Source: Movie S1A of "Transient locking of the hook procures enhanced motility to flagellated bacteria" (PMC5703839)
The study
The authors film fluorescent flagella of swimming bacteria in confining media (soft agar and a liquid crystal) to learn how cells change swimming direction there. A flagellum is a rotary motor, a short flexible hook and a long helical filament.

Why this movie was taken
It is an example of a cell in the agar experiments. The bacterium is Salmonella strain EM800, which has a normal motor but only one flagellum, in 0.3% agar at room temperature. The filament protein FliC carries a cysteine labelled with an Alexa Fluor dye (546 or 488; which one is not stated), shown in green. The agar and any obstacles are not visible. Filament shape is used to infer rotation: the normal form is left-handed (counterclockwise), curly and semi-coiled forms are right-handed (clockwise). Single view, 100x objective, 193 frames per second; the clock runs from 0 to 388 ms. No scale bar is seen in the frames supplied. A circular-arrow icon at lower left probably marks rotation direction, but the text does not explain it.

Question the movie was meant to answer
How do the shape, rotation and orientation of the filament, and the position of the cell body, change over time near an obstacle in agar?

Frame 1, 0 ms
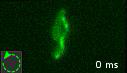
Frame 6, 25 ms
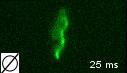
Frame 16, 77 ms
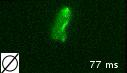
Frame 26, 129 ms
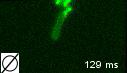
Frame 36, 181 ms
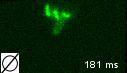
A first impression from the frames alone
The filament reels in along its own track: the tip withdraws while a bend stays in place. Seen: from 51 to 77 ms the free tip draws in by about half a body length and FliC gathers at the hook pole, yet the slanted filament segment beside mid-body keeps nearly the same position and slope (clear at 51, 62 and 77 ms). A rigid helix sliding without turning would carry its bends with it. Fixed bends with a moving tip suggest that the filament follows its own path, like a no-slip screw or a snake in a tube. Inference: in a left-handed normal helix this motion toward the hook requires the distal part to turn counterclockwise seen from the tip, by somewhat less than one turn here. That is the relative twist expected if the base were being rewound right-handed, even with little visible motor rotation. Travelling bends alone would then miss this rotation, which could explain a 'no rotation' icon during a shape change. Alternatively, agar strands may pin the bend.

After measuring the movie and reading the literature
A "non-rotating" flagellum may corkscrew as it withdraws
In two measured events (and a third judged by eye) a bacterium's tail filament was drawn toward the cell while its bends stayed almost still, so it probably turned like a screw along its own track, although the authors describe it as not rotating and no mark on the filament tests this.

The test that would settle this, a mark on the filament, is not available; axial turning is inferred throughout, from two measured events.

A single-flagellated Salmonella stuck in soft agar stops its filament, draws it toward the pole and throws it to a new side. The authors mark this phase as without rotation. The first reader noticed that the bends seem to stay put while the tip comes in.

The pixels confirm it for frames 11-16; 17-18 cannot be traced. The tip retreats 15 px, half a body length, and fluorescence moves from the distal region to the pole with the total roughly constant. Near half a pitch of withdrawal, a rigidly sliding helix should look inverted, yet the trace correlates +0.94 with its old position and -0.92 with the slid one. 'Stays in place' is approximate: the bends creep 1.25 px tipward at frame 12, then 2-3.5 px hookward by frames 14-16, when the unmoved fit is poor.

The measured repeat is movie S2A, in a liquid crystal: bends move about one fifth as far as the tip, and rigid sliding fits poorly until a full pitch has passed. The same measurement sees the bends travel tipward in the preceding run, so it detects rotation when present. S2C shows the same by eye: a trough stays near x=47 while the tip goes from about 67 to 53, although a crest seems to shift hookward beforehand. S1C is suggestive; S2B and S1B cannot test it. So: two events measured, one by eye, of six movies.

Interpretation. For a stiff helix, material moving hookward through fixed bends means turning, about 0.7 turn, in the sense of the CCW run. A filament flexing along a track would look alike but would have to reverse its own curvature. Late hookward creep suggests pulling; the onset creep leaves brief CCW drive possible. The source's drag formulas allow only 16-30% of no-slip turning for a torque-free pulled helix, against about 80% measured, so simple passive pulling is not enough: a track-like medium or base torque must be added, and neither was tested. The first reader's rewinding idea has the right sign, but pole handedness is unresolved and a CW motor torque would oppose the turn.

The paper describes the drag but says the distal end winds up 'without rotating'; Figs 2, 3 and 5 do not compare bends with tip. If turning is passive, the locked-hook conclusion can stand and only the no-rotation statement needs qualifying. Helix translation-rotation coupling is known physics (abstract only); within a limited open-access search I found no report of it in flagellar withdrawal.

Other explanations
1. Rigid slide without turning. Against: residuals several times larger and anticorrelated near half a pitch in both traced events. <5%.

2. Snake in a tube: the filament flexes along the track without axial turning. Same picture; untested without marks. Against (estimate only): reversing intrinsic curvature at a stiffness of a few pN um2 (general knowledge, not looked up) would need order 10 pN. 15-20%.

3. Left- to right-handed rewinding at the base drives the distal turn (first reader). Sign agrees: with the base held, winding right-handed turns requires the distal part to turn CCW seen from the tip. Against: a CW motor torque passed along the filament would oppose that turn; pole handedness unresolved. Could contribute, about 20%. Untested.

4. Motor still CCW: the filament screws past the stuck body and buckles at the hook. For: onset drift in agar (f12). Against: later hookward drift in both events. About 15-20%. Untested.

5. Agar strands pin the bend. The S2A repeat has no agar, so agar is not required there; agar pinning in S1A itself is not excluded, and the liquid crystal also confines the filament.

6. Focus change or body edge mistaken for filament. Against: light conserved and shifted to the pole; segment brighter than body. <5%.

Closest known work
Nearest paper opened: PMC5703839 itself. Same events, drag described, axial rotation denied. Left as new: the measured near-fixity of bends against tip in 2 events, and the inference of about 0.7 CCW turn.
PMC7326100 (opened): E. coli lacking cheY reverse when jammed, filaments always normal, without motor switching. Same: filaments relocate without a CW switch (relevant to rival 4). Different: bundles on surfaces; no single-filament retraction along its track in the passages read.
PMC7067800 (title and opening only): translation-rotation coupling measured for a microfabricated helix. Same physics; no bacterium or gel.
PMC5711944 (title and opening only): polar bundles push, pull or wrap; different event.
PMC1855780 (id from memory) could not be opened. Kuhn et al. and Turner et al. known only through the source's discussion.

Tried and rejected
Unrestricted shift search aliases by one pitch (best s = 18 px at f13); restricted to +/-6 px in a check, where synthetic controls still alias at f14 and f16. Main-movie frames 1-5 as rotation control: too fast at 193 fps for an unambiguous sense, so the S2A run was used. S2C automatic trace locked onto the clock text and its numbers are discarded; pictures only. S2B and S1B gave no usable test. First Hessian attempt failed; S2C icon detection failed, event located in a check. Mirror check: Fig. 3 looks like S2A turned by 180 degrees, not mirrored (by eye).

